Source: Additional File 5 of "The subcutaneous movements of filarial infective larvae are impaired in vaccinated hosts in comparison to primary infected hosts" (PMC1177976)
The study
The authors inject 200 infective larvae (L3) under the skin of BALB/c mice, either previously vaccinated with three doses of irradiated larvae or infected for the first time. Six hours later they cull the mice, cut slices of subcutaneous tissue about 50 µm thick with a razor blade around the inoculation site, mount them in RPMI 1640 medium and film live larvae under a microscope to compare their movements and surroundings.

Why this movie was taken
It is a detailed example of one larva and the host material around it, in a preparation where the worm is close to coming out of the tissue into the medium. The caption does not say whether the mouse was vaccinated or infected for the first time. Single panel; no stain or fluorescent marker is mentioned. Stated magnification ×200; no scale bar or clock. Recordings were made at 25 frames per second, but the timing of this file is not stated. The round objects in view are not identified by the paper.

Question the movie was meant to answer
How does the larva move here, and do host cells or tissue fibres contact its surface, and if so where along the body?

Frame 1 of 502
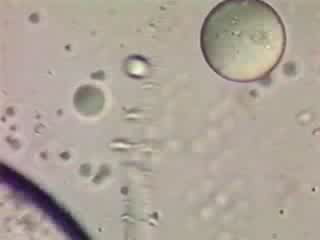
The system is an infective larva (L3) of *Litomosoides sigmodontis* in mouse subcutaneous tissue six hours after inoculation. A nematode L3 moves by contracting longitudinal body-wall muscles, dorsal against ventral, around a pressurised body cavity enclosed by a flexible cuticle. In tissue, those bends push against collagen fibres and cells and drive the worm forward; in free medium they find less purchase. The larva normally leaves the skin through collecting lymphatics, and the fastest can reach the draining node within 18 minutes of inoculation into the dermis (PMC6603047), so a larva still in the skin slice at six hours is not among the quickest. In vaccinated hosts, antibody and recruited leukocytes, notably eosinophils, can attack it there, so the movie asks how this larva moves and whether cells or fibres hold its surface.

At this moment no larva can be identified with confidence. A faint, parallel-edged column crossed by streaks could be part of its body out of focus, fibres, or a video artefact. The setting looks like the fluid margin of the slice: smooth, refractile spheres of very different sizes are probably lipid released from cut adipocytes, though the dark-rimmed arc at the edge may be an air bubble. The small scattered bodies could be blood cells, leukocytes or droplets, and nothing yet shows host material attached to a worm.

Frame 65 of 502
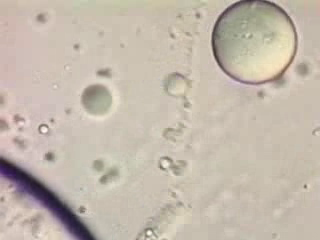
The larva is alive and bending vigorously, but it makes no clear headway here. One blunt end swings to one side, hooks sharply to the other, then straightens obliquely and fades out of focus. This fits alternating contraction of dorsal and ventral muscle, with little to push against in fluid. Whether this end is head or tail is unclear. The streaked column in the first frame was probably this body moving fast.

Small rounded bodies lie along the flanks just behind the tip in several poses, and the tip itself looks mostly bare. They could be cells or lipid droplets, and overlap in depth could mimic attachment. A beaded line of granules and droplets ahead of the tip swings with it, while nearby free spheres hardly move. Such selective movement suggests a thin strand, perhaps matrix fibre or mucoid material, that links this debris to the worm. It does not rule out stirring by the tip, because the nearest still sphere is blurred and so lies at another depth, where the flow may be weaker.

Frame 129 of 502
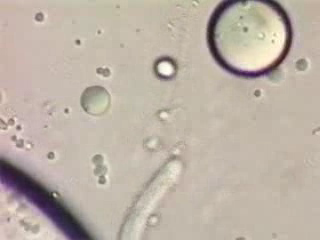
The larva keeps bending from side to side and also in depth, and its tip moves forward, draws back and comes forward again. So there is still no sustained progress, as expected of body-wall muscle working with little to push against.

The strand idea gains support. The beaded line ahead of the tip shifts sideways with the worm and passes in and out of focus, while most free spheres hold theirs until the late, field-wide refocus. A flexible fibre or mucoid thread could transmit this, though fluid dragged by the tip could contribute. The tip ends close to the nearest debris, but contact isn't resolved.

Along the body, one small rounded body stays on the inner flank at about the same distance behind the tip through several bends, so it is probably stuck to the cuticle. Others line the flanks in some poses, and the tip carries none clearly. Without stain, leukocyte and lipid droplet can't be separated. The lengthwise lines seen briefly inside the larva are probably its gut.

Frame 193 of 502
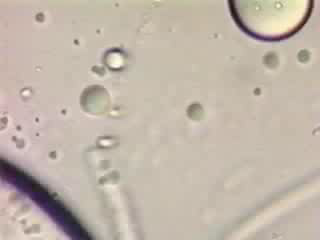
The larva keeps swinging its debris-flanked tip while another length of body, thrown into a wide loop, sweeps in from the fluid and crosses it. The tip stays beside its debris as the loop arrives and leaves within a few frames, so the loop isn't a bend of this end. It is probably a more distant stretch of the same coiled worm, curved by muscle shortening along one side with too little purchase to turn bending into travel; another larva isn't excluded. Similar lengths sweep past again later, while the tip withdraws and pushes forward.

The tether idea strengthens: as the tip withdraws, the beaded line and the refractile sphere beyond it follow by a smaller amount, then move forward with it, while the nearby mid-sized sphere stays put. A compliant strand would do this. The loops show that drag or direct contact also acts: the first leaves a free sphere in a new place, and the largest sphere jumps aside as a later length passes it, probably pushed.

The small flank body is again at a similar distance behind the tip after the loop, so firm attachment is likelier. The droplet cluster finally lying across the blurred body is probably only overlapping in depth.

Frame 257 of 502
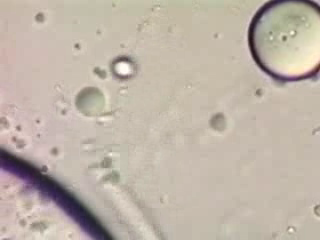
The larva keeps swinging its tip from side to side and through depth without net travel: it bends across to the far side and back, ending close to where it began. The curved second length appears and disappears again, as a loop of the same body would.

The swings now show the tether best. The tip moves farthest, the refractile sphere ahead less, and the granules beyond it least, while the large pale sphere beside the line barely moves. That graded motion suggests a compliant strand, held at the tip and probably anchored beyond view. When tip and line come into focus together, granules run almost continuously from one to the other. Drag contributes, since the mid-sized free sphere drifts with the widest swing and partly returns.

The three-droplet cluster stays put as the worm swings away, confirming mere overlap. Small bodies also cluster at the tip and nearby flanks, so my "mostly bare" description needs revising. One droplet follows the tip at a changing offset, suggesting loose suspension in the strand. Neither leukocytes nor fibre type can be identified.

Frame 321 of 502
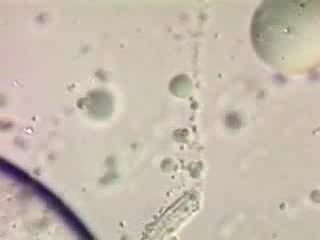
The larva keeps swinging without net travel, pushing forward, drawing back and then bending obliquely across, and it carries host-derived debris along its front region. Once the focus is brought to the worm's depth, small granules line both flanks and gather around the tip, continuing into the beaded line ahead; the lone flank body I followed was probably one of many. The lengthwise internal lines reappear, consistent with gut.

Worm, line and refractile sphere sharpen together while the free spheres blur, so they share a depth. In the last bend the tip shifts most, the lumps just ahead less, the sphere less again and the far granules least, with the free spheres moving only slightly. This again favours a compliant strand attached at or near the tip, although free spheres at another depth are only a weak test of fluid drag.

Without a scale bar, the body itself is the best ruler. Most flank granules are only about a fifth to a third of the worm's width, too small for intact leukocytes, and are probably debris or lipid in sticky material. The granular lumps ahead are about 0.6 of its width. Cells among the infiltrate in the study's ×200 tissue film have much the same size relative to their larva, so these lumps could be leukocytes, though shape alone can't show it.

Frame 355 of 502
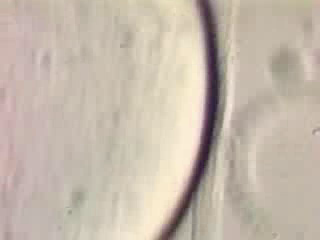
The larva straightens and pushes its tip up among the debris ahead, hooks slightly, draws back, then bends obliquely across again, so body-wall muscle still produces bending without net travel. The view has been moved, so I judge motion against the free spheres. In both large swings the refractile sphere goes roughly half as far as the tip while free spheres stay put, as a compliant strand would allow. The bodies just ahead touch or overlap the tip when it advances and separate when it swings away, so they are probably held in the strand rather than glued to the cuticle.

Defocus turns several of these bodies bright-centred, like the sphere. That doesn't separate lipid from cells, because cell-sized bodies in the study's ×200 tissue film also turn into bright blobs out of focus; some of the lumps may be cells.

The view then slides along the dark-rimmed arc. The long parallel-edged band beside it is probably the larva's trailing body, with the blurred curve perhaps another bend; fibres remain possible, and motion blur hides any attachment.

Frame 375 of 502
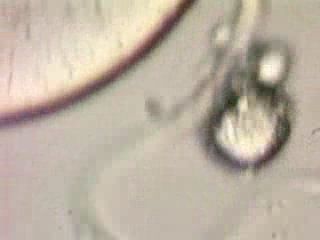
The larva's body flexes strongly along one stretch while another lies almost straight against the dark-rimmed arc. As the view follows the arc, the straight band shows smooth parallel edges and faint internal lines, and the curved length beside it has similar width and lines. That favours larva over fibres. The curved length swings away and another appears farther out within a few frames, too irregularly to be the moving view alone, so body-wall muscle is actively throwing loops. Both lengths are probably one worm, though a second isn't excluded.

The straight stretch can be followed along the arc from the debris-flanked tip to a cluster of refractile spheres, roughly 17 body widths behind that tip. The spheres keep their spacing, with a small droplet on the body's opposite flank, while wide loops form beyond them. Granular material also lines the flank there. This suggests a second contact site along the body, probably lipid in sticky matrix that may hold it locally, but overlap in depth remains possible.

Fine specks within the arc look like droplets on glass, supporting an air bubble.

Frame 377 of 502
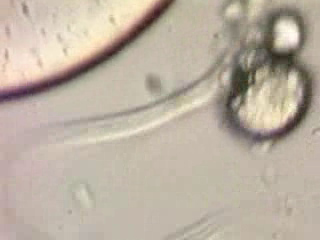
The larva's body wall opens a tight loop. From the sphere cluster its body first runs out, turns back in a hairpin and returns as the second length; one frame later the near limb reaches farther out in a gentle curve, and the returning limb has swung away and almost left view. Muscle on the outer side probably shortens as the inner side relaxes, with cuticle elasticity and internal pressure helping. The bend's closure lies out of view, but this geometry strengthens the one-worm reading.

The body between cluster and bend comes into focus with smooth flanks and internal lines, and its cuticle looks bare. A small body seen against the bend lies in open fluid once the loop moves, so that was overlap or loose contact.

The cluster stays beside the worm and shifts slightly relative to the arc and a nearby free body. This modestly favours local attachment, although drag could contribute. The contact still involves droplets, with no identifiable cells or fibres.

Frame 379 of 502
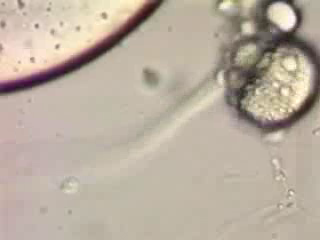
The larva swings the free part of its loop sideways and out of focus while the stretch beside the sphere cluster hardly moves, so the worm appears to pivot there. Displacement grows with distance from the cluster, and the small droplet at its edge keeps its place on the body's flank. Body-wall muscle probably bends the worm against a local hold, although the contact could still be overlap in depth.

The largest "sphere" is packed with droplets, which corrects my reading of a smooth one. It is three to four worm widths across, probably 50–70 µm, far too big for a leukocyte and more like a fat cell or lipid aggregate.

A beaded strand runs from its underside to faint converging lines, where the returning limb was last seen. These may be the worm's tapered end, which would link it to the cluster as the tether suggested, or matrix fibres. No leukocyte is identifiable on the cuticle.

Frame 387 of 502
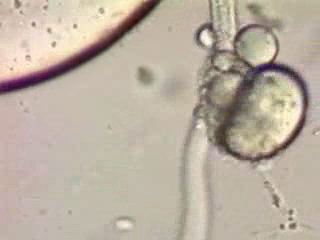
The larva straightens its free limb and swings it across beside the sphere cluster, fast at first and then more slowly. Body-wall muscle probably unbends the loop against a hold that is local but not rigid. The cluster moves as a group too, toward the swinging limb and along the body, while the arc and a nearby free body hardly shift. This favours real attachment over overlap in depth.

The worm's granular-looking body now reappears on the far side of the cluster with spheres on both flanks, so host material appears to form a partial collar around a mid-body stretch. Beyond it, the cuticle looks bare. A free body drifts as the limb sweeps past, showing that drag still acts.

The faint lines at the beaded strand's end stay while the worm swings elsewhere, so they are more likely matrix fibres than its tapered end. With deeper-rim focus, the largest sphere's droplets look at least partly superficial, so "packed" was too strong. No leukocytes are identifiable.

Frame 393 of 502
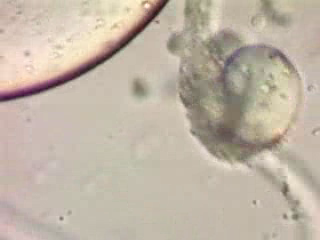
The larva bends sharply at the stretch held in the host material, and the material turns with it. Its free limb first points straight out from the cluster, then swings toward the large sphere's side and reappears beyond the sphere beside the beaded strand. This is probably muscle on that side shortening. The sphere ends inside the bend, turned and drawn back toward the trailing body, while that body and its flank droplet shift toward the arc. Relative to the nearby free body, these movements are too coordinated for simple overlap and strongly support attachment.

With focus at another depth, a ragged, granular mass shows around the outside of the bend, so the "partial collar" looks more like a thick sleeve, perhaps matrix, lipid and debris. Cells could be embedded in it, but none is resolvable. The limb leaves it smooth-sided and apparently bare. The strand shifts slightly with the worm, though their contact may be overlap. A blurred band entering across the fluid could be another loop.

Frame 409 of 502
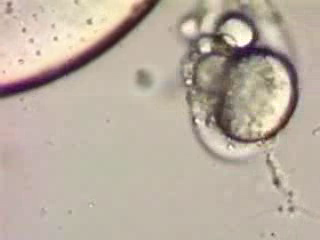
The larva sweeps its free limb around the large sphere's far side and folds it into a U under the cluster, probably by shortening muscle on the inner side while the opposite side relaxes. At first the limb runs straight out beneath the sphere. For one frame a separate, tapering, blurred length reaches from the arc to below the cluster, perhaps the worm's outlying end. The limb then bends up along the sphere's far side, and the closed U finally shows beneath the cluster.

The sphere cluster moves outward, is drawn back as the limb folds, then shifts outward again. Judged against the nearby free body, these movements keep favouring attachment. The strand's far knot, where fine fibres spread out, stays almost fixed, so it is probably anchored in matrix.

In better focus, the ragged mass resolves into many refractile droplets, suggesting mostly lipid, with no identifiable leukocytes. The bend finally shows a smooth outer edge with droplets mainly inside it, so my "thick sleeve" now looks more like a one-sided or patchy covering.

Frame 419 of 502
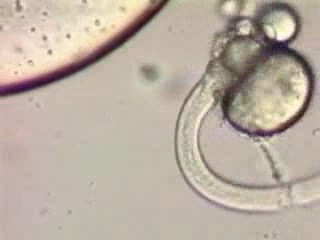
The larva opens its tight U into a wide loop, probably as muscle on the inside of the bend relaxes and the outer side shortens, helped by cuticle elasticity. The limb beyond the large sphere swings outward and blurs, then sweeps back into focus under the sphere, fastest at the end. The cluster first shifts slightly toward the arc, rolling so that the spheres overlap more, then turns back with the bending body. That coordinated twisting, while the nearby free body barely moves, is strong evidence that the worm pulls on attached material.

The boundary of contact is now clear: the body emerges from droplets and granules with smooth, apparently bare flanks, and the granular lines inside are probably gut. Material lies on both sides of the exit, so "one-sided" was too narrow; a local, uneven collar fits better.

The strand's near end follows the sphere, while its far knot stays almost fixed as the worm crosses it. This suggests the strand joins the cluster to matrix, with the worm merely overlapping it. No leukocytes are identifiable.

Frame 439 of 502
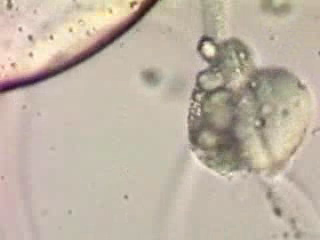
The larva straightens its loop, then swings its free limb across to the large sphere's side and hauls the attached host material away from the arc. Body-wall muscle probably relaxes along the old bend and then shortens on the sphere's side. The material first elongates and rolls around the body as the limb comes straight out, then the whole cluster shifts quickly late on, while the nearby free body barely moves, so it is still firmly carried.

The strand's far knot now follows by somewhat less than the sphere. I had called it nearly fixed, so its anchorage must be compliant, or loose.

The mass covers a stretch several body widths long: the trailing body enters one end and the limb leaves the other, with a pale band crossing the sphere that is probably the worm. Sliding along the cuticle can't be excluded. Two blurred bands in the fluid are probably outlying loops. With focus changes the sphere looks smooth with droplets on it, favouring lipid; no leukocytes are identifiable.

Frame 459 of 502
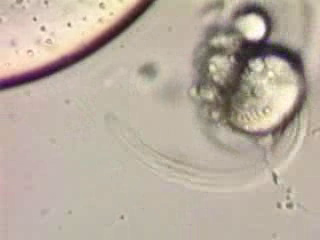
The larva wraps its free limb around the large sphere and draws its outlying length in toward the cluster. The limb first bends beneath the sphere, then swings up and over its far side and across the trailing body, while a wide S-shaped stretch comes to run beside that wrap. The two turns lie side by side around the sphere, so the outlying bands were probably loops of this worm, although the bend joining them is out of view. The free end then comes into view as a blunt tip lying over the free body, which it seems to nudge, and swings outward as it blurs. Because of that overlap the very end can't be called bare; the stretch behind it looks smooth. Head or tail can't be told.

Body-wall muscle inside the coil probably shortens and presses on the material: the sphere's side flattens against the worm, then rounds up as the coil shifts, as a soft fat cell or lipid drop would. The cluster rolls, while the free body and the strand's far knot move little. The bulky mass may give the worm purchase that fluid cannot, yet the worm does not break free. Contact remains local, with smooth cuticle beyond it and no identifiable leukocytes.

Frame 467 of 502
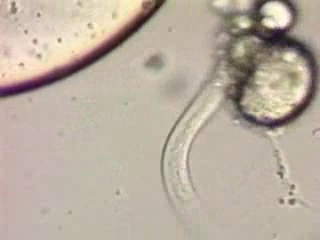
The larva unwraps its coil and swings the free limb back into open fluid, but the host material still holds it. Muscle inside the old bend probably relaxes while the opposite side shortens, helped by cuticle elasticity. The limb slips off the large sphere's far side, blurs beneath it, opens into a C and finally trails away in a gentle curve, slowing as it opens.

The sphere's flattened edge rounds up as the limb leaves it, supporting a soft lipid body. Judged against the nearly still free body, the cluster shifts away from the sweeping limb, rolls, then largely returns, like a load on a compliant hold. The strand's far knot moves the same way by a little less.

In focus, the contact boundary is sharp: fine granules and droplets collect around the exit, then the flanks are smooth and apparently bare over several body widths, with granular gut probably visible inside. No leukocytes are identifiable, though cells hidden in the mass can't be excluded.

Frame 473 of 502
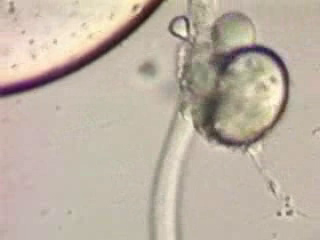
The larva straightens its C-shaped limb, then swings it back until it lies almost in line with the trailing body, turning the attached material with it. Muscle along the old bend probably relaxes first, then muscle on the large sphere's side shortens. While the limb unbends, the cluster shifts only slightly. As the limb swings, the cluster moves quickly toward the arc and rolls, and the free body follows far less, so the worm still carries its load.

With the body nearly straight and in better focus, the contact can be traced through the mass. It covers roughly three body widths: granules line the flank facing the arc, a rounded body overlies or presses on the worm, and spheres crowd the other side. This supports an uneven mid-body collar. A small droplet at its rear edge tapers to a point on the flank, as if pulled by sticky material or a fine fibre.

The strand tilts as the sphere moves, and its far knot follows by less, as a compliant tether would. The emerging limb looks smooth and bare, though slightly defocused, and no leukocytes are identifiable.

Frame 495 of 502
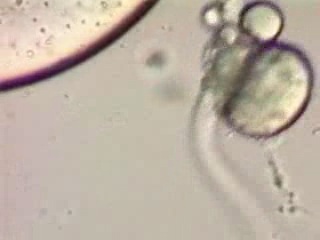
The larva repeatedly bends its free limb toward the large sphere's side, rocking the attached material without shedding it. Muscle on that side probably shortens, then partly relaxes as each bend opens. The cluster first shifts along the body, swings quickly away from the arc by more than a body width, swings almost all the way back, then moves out again and finally tilts with a sharper bend at the exit. The free body moves far less, so the load is still carried rather than stirred.

The collar's arc-facing side is ragged with droplets and granules. A small rounded body near the exit persists through several poses; it could be a cell or a droplet. In the last bend the limb emerges farther up beside the sphere, probably because the collar has rolled or bunched, though sliding along the cuticle is possible.

The teardrop droplet keeps its place, and its point is still visible in some poses. The strand's knot follows the lengthwise shift by less but barely follows the sideways swing, as a slack tether would. The limb looks smooth and bare, and no leukocytes are identifiable.

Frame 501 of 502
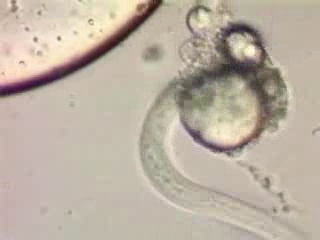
The larva opens its bend, then curls its free limb into a wide hook beneath the large sphere, still carrying its load. Muscle on the inside of the old bend probably relaxes, then shortens again along a longer stretch. In one quick step the cluster swings toward the arc and rolls as the limb straightens and blurs; the roll continues more slowly while the hook forms, and the free body scarcely moves.

The roll exposes a ragged granular flap on the sphere's far side, so the load extends beyond the collar I described. A pale rounded body in it could be a cell or droplet, and a fine line reaching it from the smaller sphere may be fibre or membrane. The strand tilts and lengthens after the sphere while its knot shifts little, as a compliant tether would.

The hooked limb is sharply focused, with smooth flanks and probable gut granules inside. To the end, then, host material, mostly lipid-like, grips a local stretch without stopping bending; no leukocyte is identifiable, and the larva has not broken free.

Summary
A nematode larva moves by shortening longitudinal muscle on one side of its pressurised, cuticle-covered body while the other side relaxes. Bends become travel only if they push against something. File timing is unknown, so I give frames.

From the start to about 349, the larva swings, advances and withdraws one blunt end without net travel. Granules line that end (299–328), and a beaded line of droplets and lumps ahead follows it by graded amounts: the refractile sphere moves about half as far as the tip. Another looped length sweeps past this end (138–140, 175, 185–193) and displaces free spheres.

The view then slides along the body (350–375) to a cluster of lipid-like spheres and granular debris, roughly 17 body widths behind that end. Beyond it the larva throws wide loops, hairpins and U-bends. From 387 to 501, the cluster shifts and rolls with the bends, while the nearby free body moves much less. At about 449–455 the worm wraps round the largest sphere and flattens its side; the sphere rounds up as the coil loosens (457–467). The larva ends in a smooth hook (501), still vigorous and still carrying its load.

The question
The movie answers partly. It clearly shows vigorous bending and coiling without sustained progress (5–349, 376–501). That resembles the larva in free medium in the study's first film, described as having no grip, more than the S-shaped progress its authors describe in tissue. Host-derived material clearly contacts the surface locally: an uneven collar of droplets and granules, about three body widths long (387, 473), moves with the worm. Beyond it, the cuticle looks smooth and bare (419, 467, 501). Granules also lie around the tip and flanks of one end (321). A strand joins the cluster to what may be matrix fibres (387), but direct fibre contact with cuticle isn't established. No leukocyte is identifiable, though some lumps ahead of the first tip are about leukocyte size, and hidden cells can't be excluded. Vaccination status can't be inferred.

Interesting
1. The two ends may differ, but this movie can't show it. One carries granules, visible mainly when sharply focused (299–328). The other is seen only briefly, lying over a free body and then blurred (456–461). Head and tail are unidentified and a second worm isn't fully excluded. Follow whole larvae, identify the ends, and add lectin and fluorescent-bead binding.

2. The bulky load resists and deforms as the worm coils (449–467). It could give purchase or hinder escape. I'm fairly sure of the attachment and deformation, though roll also changes the sphere's outline, but not of either effect. Stain with BODIPY and perilipin antibody, then compare travel before and after removing the load.

3. Granule-bearing strands behave as compliant tethers (257, 321, 439, 501). Confidence is moderate, because the free spheres that stay still lie at another depth and test fluid drag only weakly. Matrix or mucoid material is likeliest. Extracellular DNA is a speculative alternative here, although earlier studies, including one in this species, indicate that neutrophil DNA traps catch L3s (PMC11902130). Use collagen imaging, DNA, neutrophil and eosinophil stains, and collagenase versus DNase, in vaccinated and first-infected mice.

